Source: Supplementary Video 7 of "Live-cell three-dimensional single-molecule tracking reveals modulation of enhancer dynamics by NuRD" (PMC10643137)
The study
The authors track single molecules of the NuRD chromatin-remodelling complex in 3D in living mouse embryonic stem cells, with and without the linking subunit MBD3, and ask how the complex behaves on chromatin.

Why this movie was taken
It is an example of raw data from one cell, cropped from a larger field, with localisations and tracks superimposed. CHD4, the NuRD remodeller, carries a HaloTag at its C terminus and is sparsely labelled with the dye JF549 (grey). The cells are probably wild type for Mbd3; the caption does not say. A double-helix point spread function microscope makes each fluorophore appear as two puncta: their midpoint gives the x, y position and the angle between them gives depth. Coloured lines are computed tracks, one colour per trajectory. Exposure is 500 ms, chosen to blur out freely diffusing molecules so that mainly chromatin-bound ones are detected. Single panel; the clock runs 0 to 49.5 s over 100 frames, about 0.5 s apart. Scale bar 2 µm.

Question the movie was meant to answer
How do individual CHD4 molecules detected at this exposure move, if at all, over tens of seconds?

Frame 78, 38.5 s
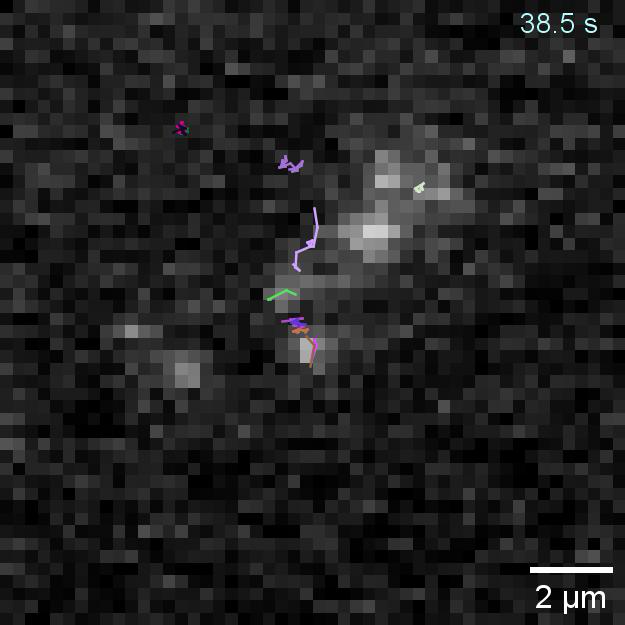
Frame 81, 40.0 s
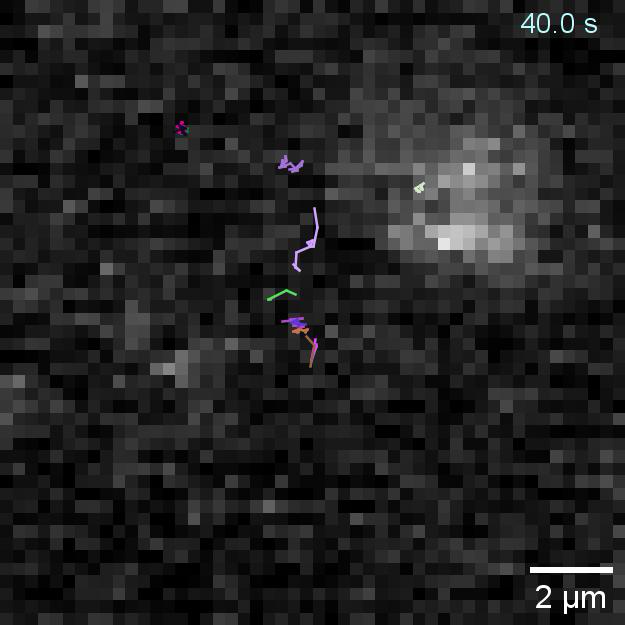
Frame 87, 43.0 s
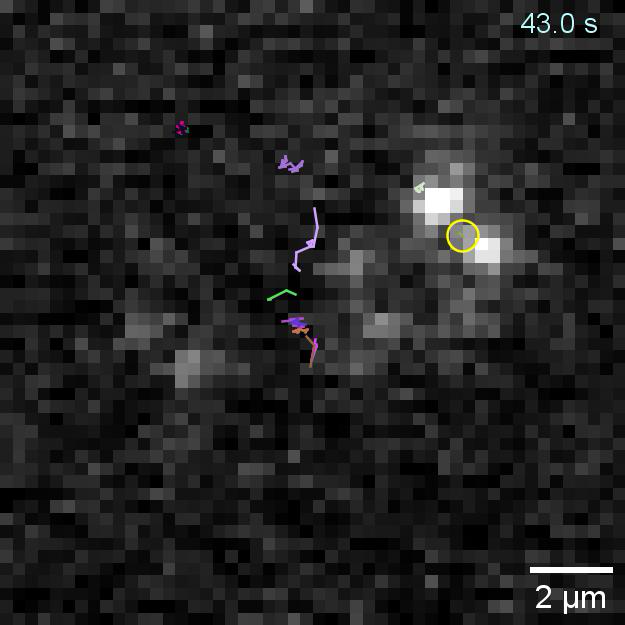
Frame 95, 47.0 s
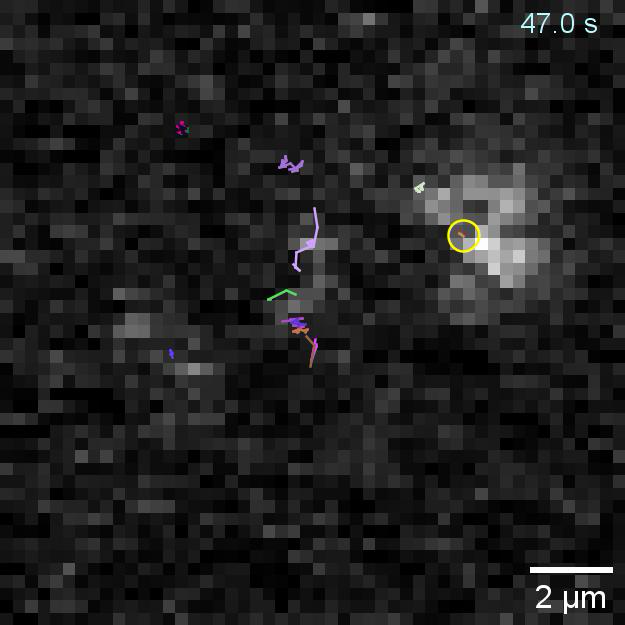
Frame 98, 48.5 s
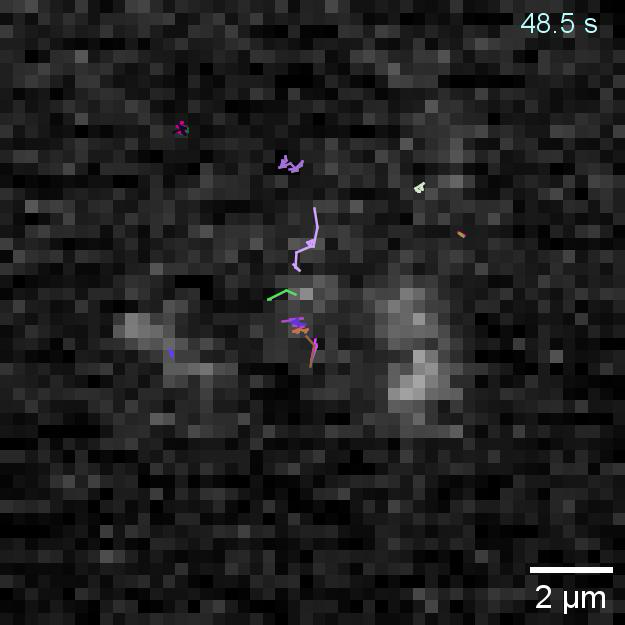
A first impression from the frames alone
One field may show a whole search, capture, hold, release and slowing cycle of CHD4. Seen: haze and a broad cloud (38 to 40 s) give way to a dim pair, then a bright compact pair at 42.0 s. Its midpoint stays within about 0.2 µm to 46.5 s. At 47.0 s the light opens into an uneven, partly ring-like patch about 3 µm across, and two blurred patches then move in steps of 1 to 2 µm before slowing at 49.0 to 49.5 s. Established: bleaching or blinking leaves darkness, not light that moves off. Inference: this is the strongest case here for true unbinding, so about 4.5 s may be one real bound period. Identity before 42.0 s and after 47.0 s is not proven.

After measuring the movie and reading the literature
Bright CHD4 spot holds, then its light scatters
In one event, a bright CHD4 spot stays put for about five seconds and its light then spreads and moves off, but too little light remains, and too many other spots are nearby, to say that one molecule was caught and released.

CHD4 is the remodelling engine of NuRD. In this clip only molecules that stay nearly still for half a second should look sharp. The first reader proposed that one molecule is seen searching, binding, holding, leaving and slowing.

The decisive tests come first, because they went against it. A single released emitter should keep its light. Net light is 79, 44 and 18% of the held level in the three exposures from 47.0 s and 33-39% afterwards, although a compact pair is visible again. The approach has the same gap: full light at 40.0 s, 18% at 40.5 s. A displaced second image, the strongest sign of release, also appears in 23 of 136 frames taken from the middle of holds in three crops. Similar light fills this region in 8 of 61 frames unrelated to the event, and faint separate light lies near the later positions at 41.0-43.5 s. Continuous identity cannot be tested with 500 ms frames.

What is seen is still real. A sharp pair holds from 42.0 to 47.0 s with 0.05 µm scatter. The full-field movie confirms the frames are consecutive and the crop fixed. At 47.0 s the light fits about half the held image plus a copy 1.36 µm aside, so the 'ring' may be two overlapping double images. Blurred pairs then shift by about 2.2 and 1.4 µm before slowing, on weak fits. Of 25 tracks in the three crops, nine really end; five vanish cleanly, and only this one ends with a displaced copy of comparable fit gain. That leaves release plausible, if some light passes out of the 4 µm depth, which a simulation allows but does not favour.

The chief rival is two overlapping emitters, one lost and one moving. The held pair is about twice as bright as a typical lasting pair in this nucleus, with half-level pairs before and after.

The source paper already reports switching: 51.5% of its classified 20 ms CHD4 trajectories contain both free and bound parts. At 500 ms it classes all tracks as bound, links within 500 nm, and says bleaching hid dissociation. Yeast remodellers show release after 4-7 s (PMC8352589). The kind is known; this event is not described.

My judgement, for one event: release of part of the light about 40%, a complete single-molecule cycle about 10%. The cause of the spread is untested, and five seconds is not a bound lifetime.

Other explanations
1) Two emitters superposed, one lost and one moving, about 35%. For: held pair sum 183 and 226 units in unsaturated Video 2, against a median of 105 for lasting pairs in this nucleus (95th percentile 184, 99th 239); amplitude about 0.5 before, 0.9 during, 0.5 after. Against: depth and oblique illumination alter brightness, blur lowers template amplitude, sparse labelling disfavours it, no half-step within the hold.
2) Bleaching or blinking with an unrelated emitter passing, about 25%. For: displaced light in 23 of 136 mid-hold frames, similar box light in 8 of 61 uninvolved frames, faint separate light nearby at 41.0-43.5 s. Against: needs coincidence within one exposure, and the fit gain is at the high end of the null.
3) Bound chromatin or enhancer motion, unlikely: 1.4-2.2 um per 0.5 s is beyond the 500 nm linking limit and far beyond bound D of 0.006-0.018.
4) Splice, crop drift or display artefact: rejected for positions by the Video 2 match; clipping in Video 7 makes the held light, and thus the later deficit, if anything underestimated.

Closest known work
PMC10643137 (source, opened) is nearest: same CHD4 tag and microscope; free-bound switching in 51.5% of classified 20 ms CHD4 trajectories; differs in not following release at 500 ms. PMC8352589 (passages opened): yeast remodellers switch between bound and free in fast tracks, with 4-7 s residence from 250 ms motion-blurred imaging corrected with H2B, and a warning that loss may be bleaching or defocus; other species, no CHD4, populations. PMC6023872 (passages opened): 500 ms CHD4 tracking in mouse ES cells; constrained-to-linear transitions while bound; bound-to-free named as future work. PMC4095940, PMC10575952, PMC8286828: titles/abstracts only, nuclear target search. Left as new: only that one blurred 500 ms ending might be a release, unproven.

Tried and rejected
Displaced copy as proof of release: rejected, since 23 of 136 mid-hold frames also pass. The fit also passes in other end windows (16 of 74), mostly crowded spots whose core light persists. A third spot below the held pair looked like a second emitter; the average of 48 other bright same-orientation pairs has a similar weak extension, so it may be a side lobe. Circle finding first failed on Video 8, redone. Following the event after 49.5 s: no comparably bright pair at the last position at 53.0 s or later, seen every 3.5 s only. One literature search returned mainly camera-deblurring papers.

